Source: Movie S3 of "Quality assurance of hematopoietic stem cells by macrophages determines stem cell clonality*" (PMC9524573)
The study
The authors film haematopoietic stem and progenitor cells (HSPCs) and macrophages in live zebrafish embryos, in the caudal haematopoietic tissue (CHT, a vascular plexus in the tail that serves as the embryonic niche), and test what contacts between the two cell types do.

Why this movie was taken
It is part of the basic description of these contacts and looks at HSPC viability. Embryo at 72 hours post-fertilization, runx1+23:mCherry (nuclear-localised, HSPCs) with mpeg1:BFP (macrophages), stained with Acridine Orange, used here to mark dying cells. The caption does not list display colours; they appear to be magenta for HSPCs, blue for macrophages and green for Acridine Orange. One panel. A dashed circle, not explained in the caption, appears to mark the HSPC to follow. 23 frames; the small printed clock starts at 0 and seems to end near 44.5 min, about 2 min per frame. Scale bar at lower left, probably 5 µm (hard to read).

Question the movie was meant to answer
Does the marked HSPC show the cell-death stain, and if so, when and where relative to macrophages?

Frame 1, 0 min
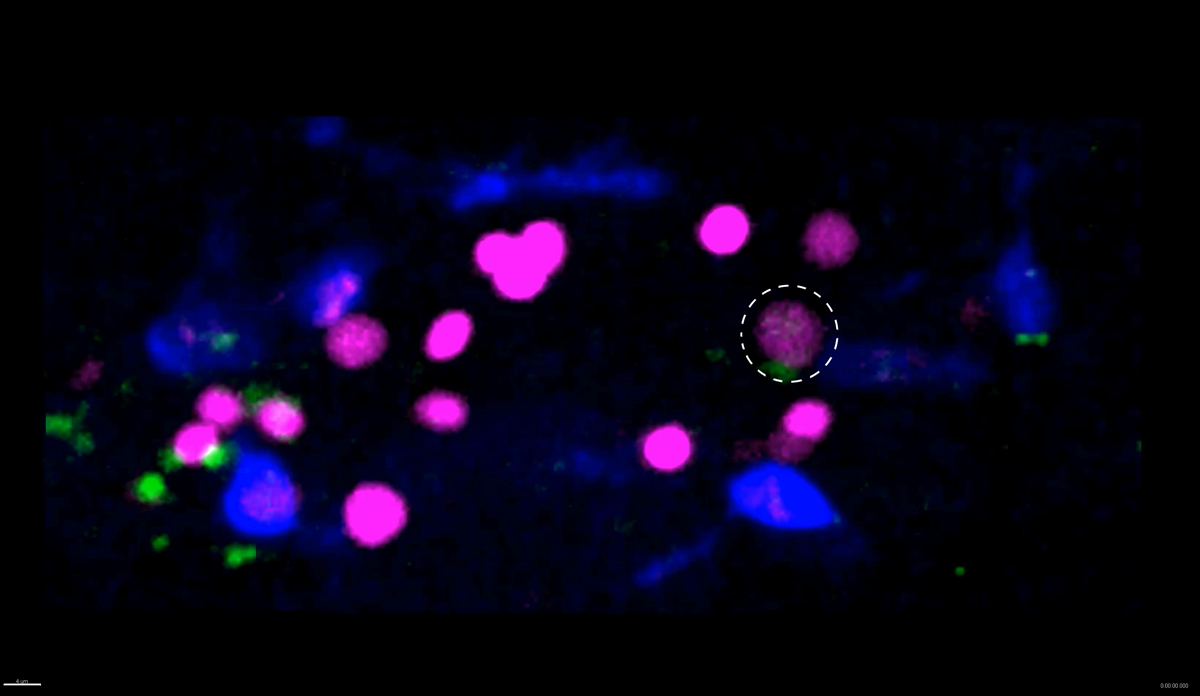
The caudal haematopoietic tissue is a temporary niche, where HSPCs that have left the aorta lodge among vessels, expand and move on, while resident macrophages patrol and touch them. In this niche, surface calreticulin on HSPCs acts as an "eat-me" signal, and a macrophage may then take a small sample or engulf the whole cell (PMC12012832). Here runx1+23:mCherry reports HSPC nuclei and mpeg1:BFP reports macrophages. Acridine Orange binds nucleic acids and marks dying cells, but it can also collect in acidic compartments; in live worms it labels mainly corpses that have already been internalised (PMC10153301). The test is whether the circled HSPC becomes stained, and whether that happens before or during macrophage contact.

At the start, most HSPCs have compact, smooth-edged nuclei without obvious stain, consistent with viability. The circled HSPC is still round, but its mCherry is dim and mottled, and very faint Acridine Orange speckle lies over its nucleus, which a similarly dim HSPC nearby lacks. A stronger stained patch sits at its edge, and a faint, elongated macrophage lies beside it. The patch could be neighbouring debris and the speckle is weak, so death is not established. Several macrophages overlap mCherry signal, probably from earlier uptake of HSPC material, although weak reporter expression or overlap in depth would look similar. In the HSPC cluster near another macrophage, Acridine Orange lies mainly beside the nuclei, with overlap on two, so the niche already holds some stained material.

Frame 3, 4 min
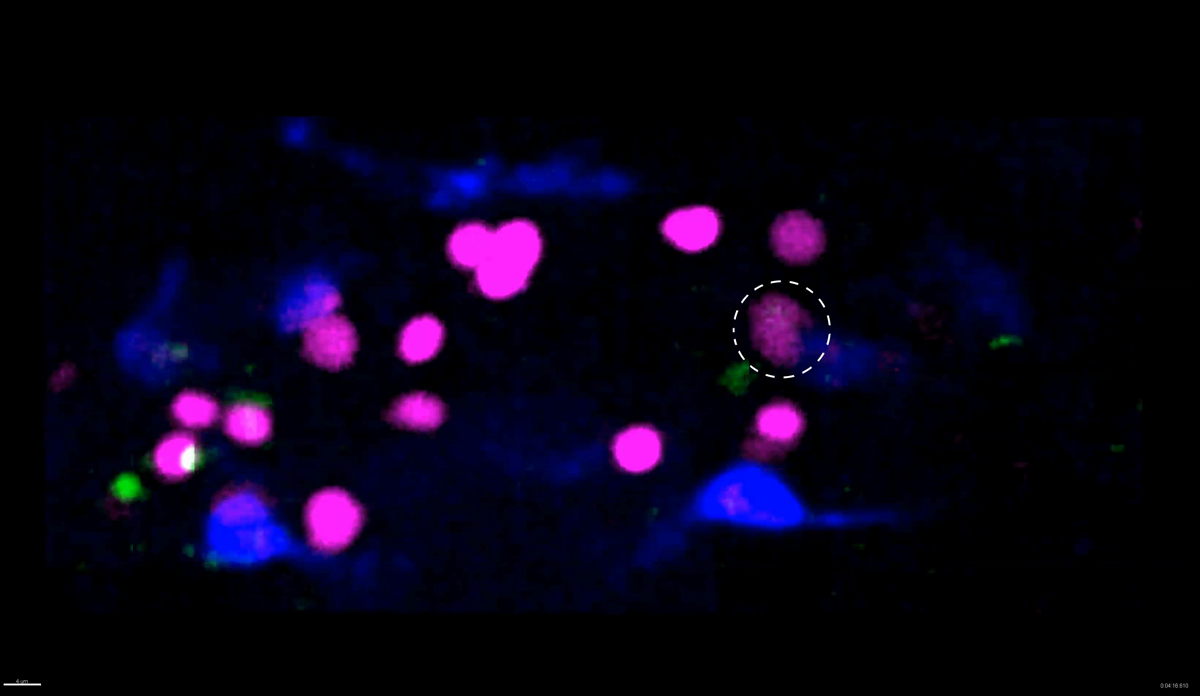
The circled HSPC is coming into contact with the macrophage without gaining death stain. The Acridine Orange patch that touched its edge has separated and now lies outside the circle, so it was probably neighbouring debris rather than a dying part of this cell, and the faint speckle over the nucleus has weakened to about half. The nucleus keeps its mCherry and has not fragmented. While the whole field drifts, the HSPC first shifts slightly away and then toward the macrophage, which has drawn in its far end and become more compact. By 4 min the nucleus is less round, flattened where the macrophage meets it, which could reflect pressing by the macrophage or the HSPC's own movement.

Elsewhere, the large macrophage below extends a long, thin process, as patrolling cells do. Bright mCherry bodies appear for one frame only, probably HSPCs carried by blood flow. In the HSPC cluster, Acridine Orange overlaps one compact nucleus's edge, which alone does not show death. The macrophage beside the cluster shifts off a dim, round HSPC nucleus that it overlapped at 0 min, so part of that overlap was a neighbour in depth rather than cargo.

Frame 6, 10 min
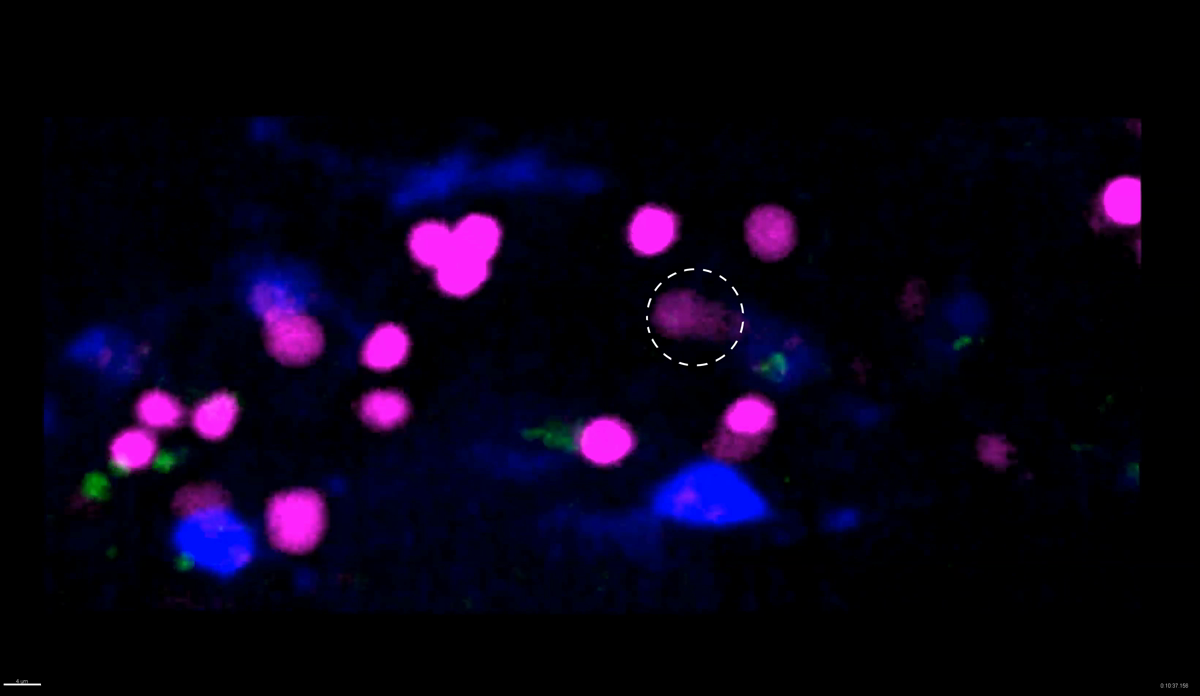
The circled HSPC shows no clear death stain while it moves away from the macrophage, which follows it. Measured against its HSPC neighbours, both cells shift the same way, the HSPC by about 7 µm (taking the scale bar as 5 µm) and the macrophage by about half as far, reversing the earlier approach. Already at 6 min a dimmer part of the mCherry body reaches into the macrophage's near edge, and it remains as a tail pointing back at the macrophage through 10 min. This could be a nucleus deforming as the cell crawls, or the macrophage pulling on or nibbling it; no fragment is seen being taken up here.

The loose Acridine Orange patch below the HSPC stays there until 8 min. At 10 min a similarly loose, equally bright patch appears well away, beside another HSPC, so the debris has probably drifted off. At the same moment separate stain appears inside the first macrophage, which had none visible before. This is probably a phagosome or lysosome acidifying around earlier cargo, or a newly caught particle.

In the HSPC cluster, the stain overlapping the nuclei largely separates from them while they stay bright and compact, which favours passing debris over dying cells.

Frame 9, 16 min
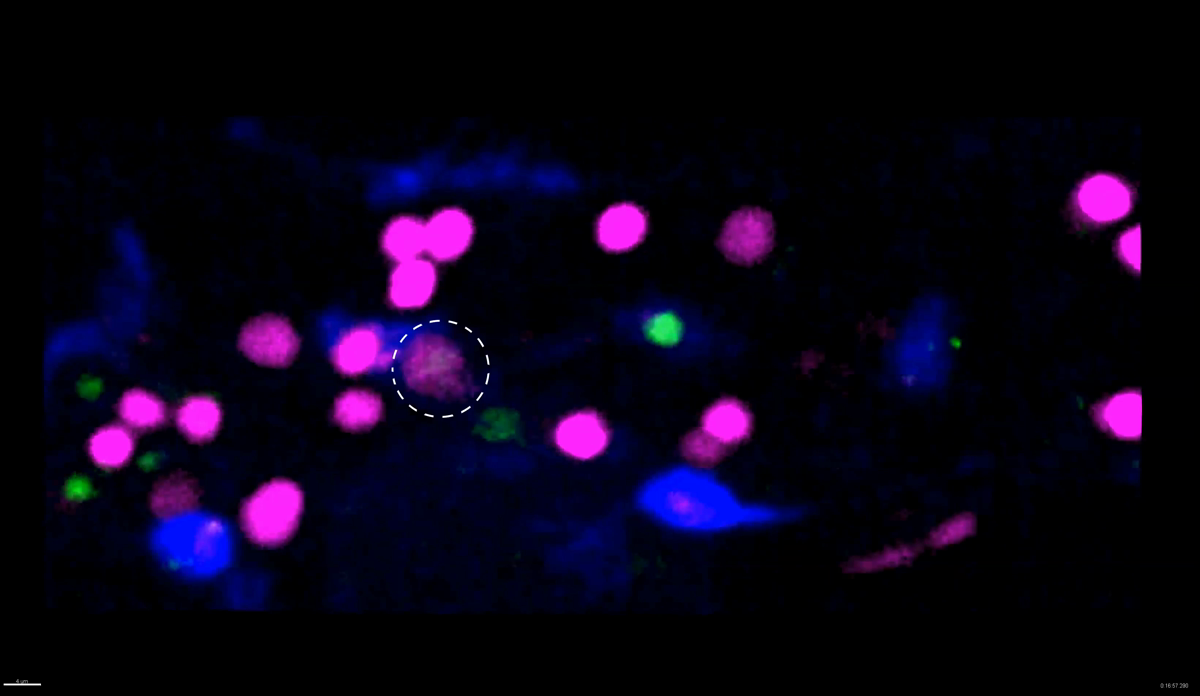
The circled HSPC escapes the first macrophage and reaches a second one, still without clear signs of death. Between 12 and 14 min it travels about 17 µm, some two nuclear diameters, past stationary HSPCs, trailing a thin mCherry tail. At 14 min the first macrophage stretches out after it: its stained body shifts about 10 µm the same way, and a thin macrophage strand lines up with the HSPC's tail, so the two were probably still tethered. By 16 min the HSPC is rounded again and its tail has gone, which suggests a reversible stretch, from active crawling, flow or pulling against the tether, rather than breaking up. Faint Acridine Orange speckle is again visible over its nucleus from 14 min, about as weak as at 0 min. This could be early damage, weak DNA binding or overlap in depth; the nucleus has not condensed or fragmented.

Stain inside the first macrophage brightens into a compact body within a clear hole in its BFP, as expected of cargo concentrating in an acidic compartment, though a newly caught particle would look similar.

The second macrophage leaves one HSPC round and unstained, passes to the next, and by 16 min touches the circled cell. mCherry material moves with it, which favours earlier uptake over chance overlap.

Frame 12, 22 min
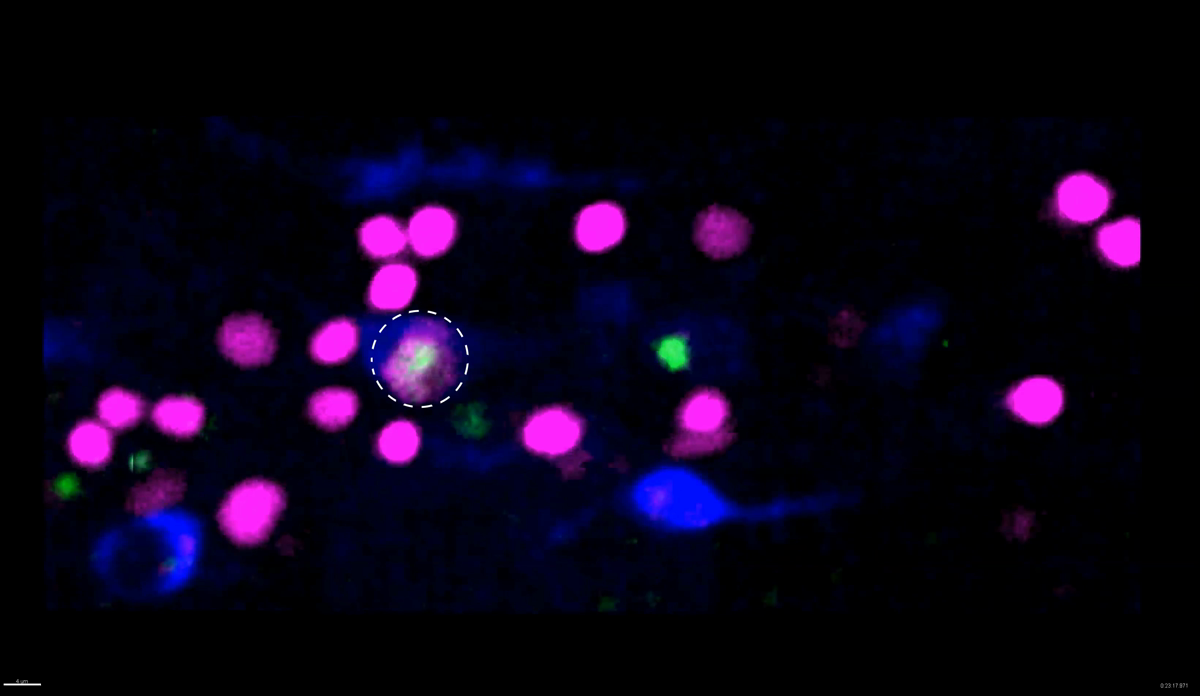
The circled HSPC now takes up the death stain, after the second macrophage has wrapped most of the way around it. The macrophage leaves the bright neighbouring HSPC, which stays compact and unstained, and spreads onto the circled cell from 18 min, carrying its mCherry material to the contact side, where it merges with the circled signal. By 20 min macrophage signal borders about four fifths of the HSPC's outline, while HSPCs away from macrophages show no such rim. Acridine Orange is still weak then, roughly twice the earlier speckle, and rises sharply only by 22 min (about 23 min on the printed clock) as a bright patch within mottled mCherry.

The strong staining therefore follows contact and extensive wrapping, although weak speckle was present before. The macrophage is probably engulfing a stressed or failing cell, recognised by "eat-me" signals not visible here; killing by the macrophage, or stain collecting in an acidifying phagosome, would fit too. A gap of weak macrophage signal remains on one side, and coverage above and below the cell cannot be judged, so complete enclosure is not shown.

The macrophage beside the HSPC cluster opens into a ring around a dark space by 20 min, probably a large vacuole or an engulfed unlabelled cell, with mCherry material in its rim.

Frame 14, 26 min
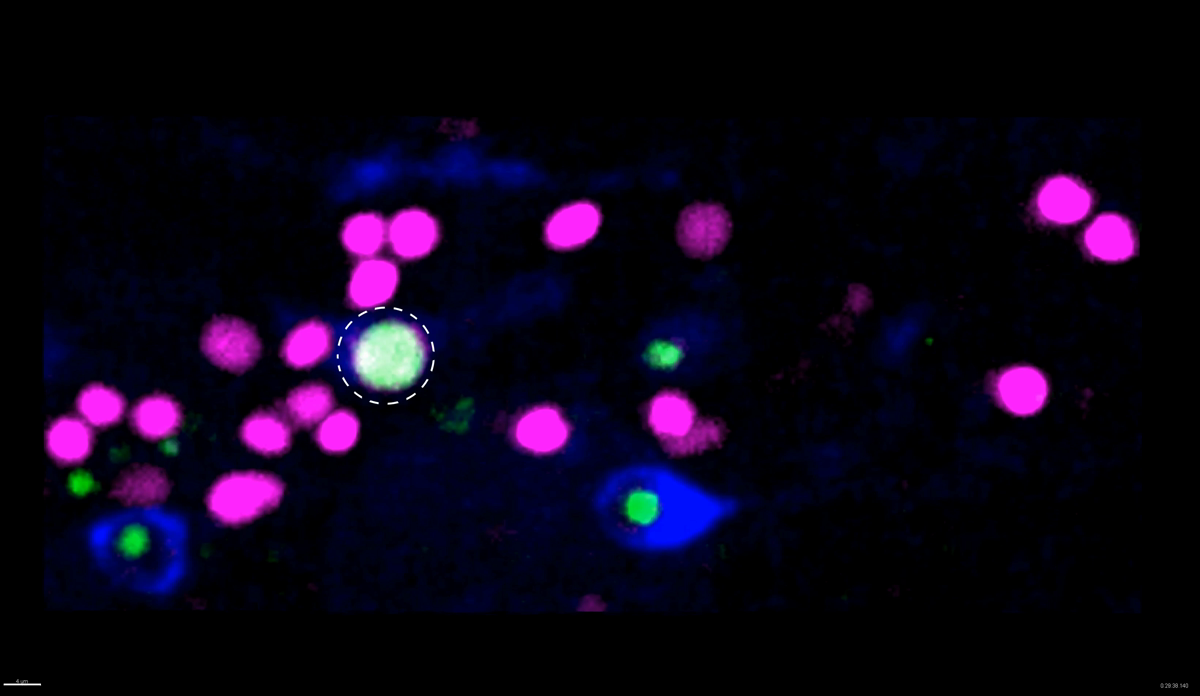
The circled HSPC is now strongly positive for the death stain, held within a macrophage rim that goes most of the way around it. Acridine Orange spreads from the patch at 22 min through most of the mottled body by 24 min (about 25 on the printed clock) and fills it evenly by 26 min. The clock reads nearly 30 min there, because the last step is a double one, so the final filling took up to 4 min. The body becomes round and even but does not shrink: at about 10 µm across in mCherry it is wider than the 8 µm nucleus seen at 16 min, and it keeps its mCherry. This argues against a collapsed, condensed or fragmented nucleus; the nuclear reporter and stain may now fill the whole cell, with the macrophage's own mCherry material perhaps adding to it. Macrophage signal borders about three quarters of the outline at 24 min and somewhat less at 26 min, so wrapping is extensive, but a sealed phagosome is not resolved. Neighbouring HSPCs stay compact and unstained, so this is not general staining of the tissue. The order still does not separate clearance of an already failing cell from killing by the macrophage, and phagosome acidification could add signal.

Two other macrophages change by 26 min. The large lower one withdraws its long process and shows a compact stained body inside a new cavity; the one by the cluster gains stain within its existing cavity. Both probably hold dying material in phagosomes, though acidifying vacuoles or a focus shift could contribute, and their onset falls largely within the double step. This makes the earlier vacuole more likely to be a phagosome.

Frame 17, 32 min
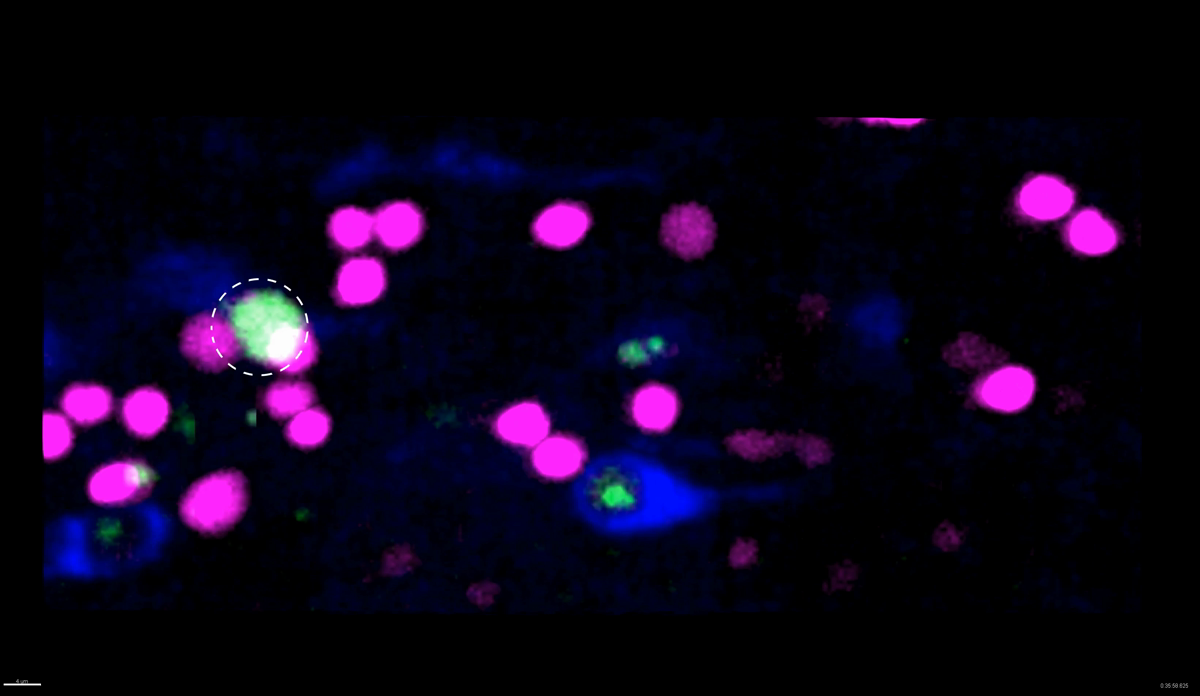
The second macrophage now appears to be carrying the stained HSPC away, which makes firm attachment or engulfment more likely. Between 26 and 32 min (about 30 to 36 on the printed clock) the stained body stays with the macrophage as both travel about 16 µm past HSPCs that hold their places, nearly half of it in the last step. At 30 min macrophage signal caps both the leading and the trailing side of the body; by 32 min it spreads broadly ahead, with a faint strand behind, so cargo transport fits better than crawling by such a cell, though a fully closed phagosome is still not resolved. The bright overlap at 30 and 32 min is an HSPC neighbour crossed in projection, not condensation. Acridine Orange remains strong, while mCherry, measured clear of that neighbour, is only modestly below its peak by 32 min and about as bright as before staining, so there is no clear loss of the reporter yet.

The other macrophages may be processing their cargo: stain breaks into grains in the large lower cell, splits in two in the first macrophage and fades beside the cluster, though focus could contribute. A mobile HSPC overlaps stain at 28 and 32 min but is clear at 30 min, favouring passing debris over death.

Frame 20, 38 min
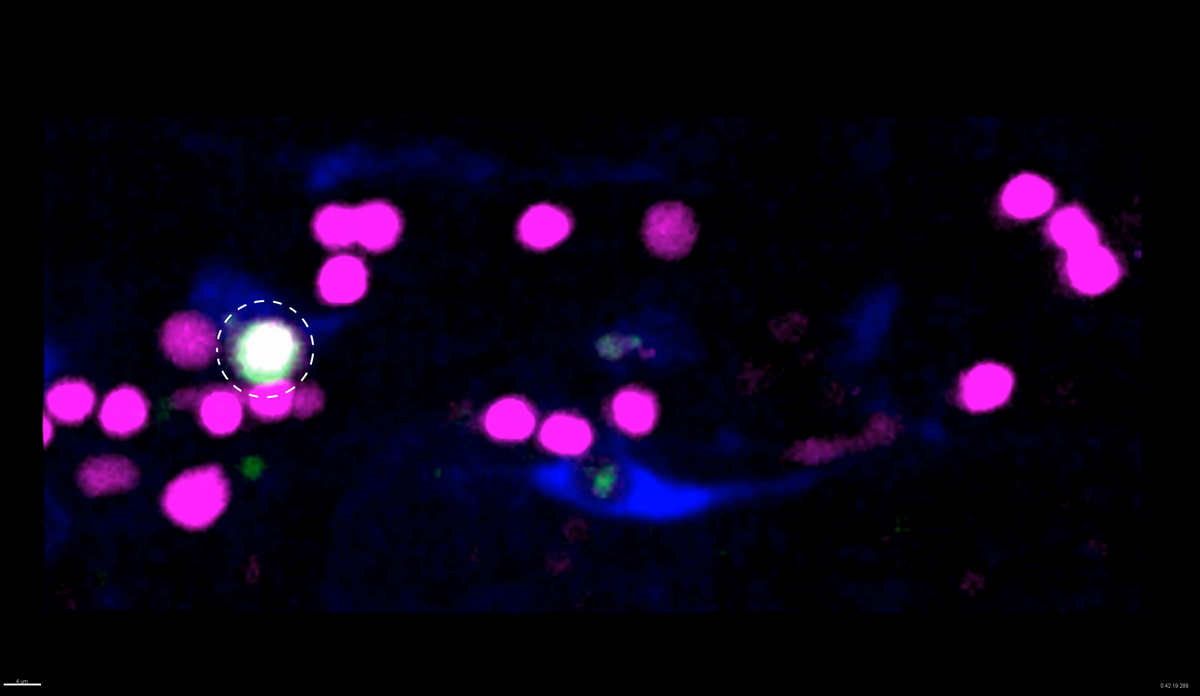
The second macrophage keeps its grip on the stained HSPC, but its transport has paused and then partly turned back. Measured against stationary HSPCs, the stained body barely moves until 36 min. By 38 min (about 42 min on the printed clock) body and macrophage shift together by about 4 µm, bringing the body over an HSPC that stays put. The intense mCherry overlap therefore comes from two cells stacked in depth, not condensation. Acridine Orange remains strong and the body stays round and unfragmented. Macrophage signal gathers against one side, with a strand along another; the shared reversal supports attachment or engulfment, still without proof of closure.

Other HSPCs seem to be spared: a stained particle crosses the edge of a large HSPC at 36 min and is clear of it by 38 min, while that nucleus stays smooth and bright, as expected of passing debris.

The large lower macrophage elongates and extends its processes again while its stained cavity shrinks and dims, perhaps resuming patrol as it digests its cargo. Stain in the first macrophage also falls to a small fraction of its earlier level, as further digestion would predict, though focus shifts could contribute to both.

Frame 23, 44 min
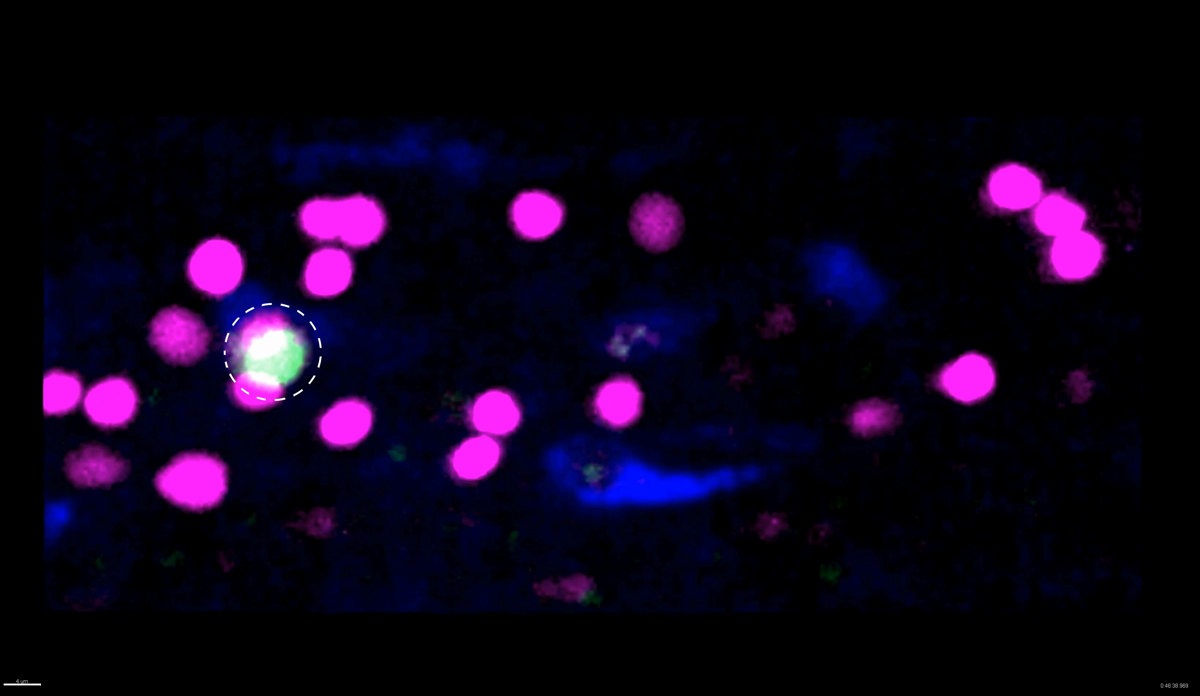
The second macrophage still holds a stained HSPC that has not fragmented by the last frame (nearly 49 min on the printed clock), so clearance is unfinished some 19 min after the body filled with stain. From 42 min the stained body shifts relative to the HSPC stacked over it, which keeps its place among neighbours. Their separation confirms that the intense overlap came from two cells in projection. The exposed part of the body stays round, with strong Acridine Orange and mCherry about as bright as before staining, so the reporter has not been degraded much. Macrophage signal still borders much of the outline and is strongest on one side, as expected of a cell keeping hold of its cargo, though phagosome closure remains unproven.

Another macrophage curves around a newly arrived HSPC at 40 and 42 min; by 44 min the HSPC has gone without staining and the macrophage is compact. Contact therefore need not kill, although flow may have carried the HSPC past.

Stain in the large lower macrophage fades to grains and almost vanishes from the first macrophage, consistent with continuing digestion or a focus shift. Overall, the marked HSPC became clearly death-stained after a macrophage had wrapped most of it, with only faint speckle before; whether engulfment caused death remains unresolved.

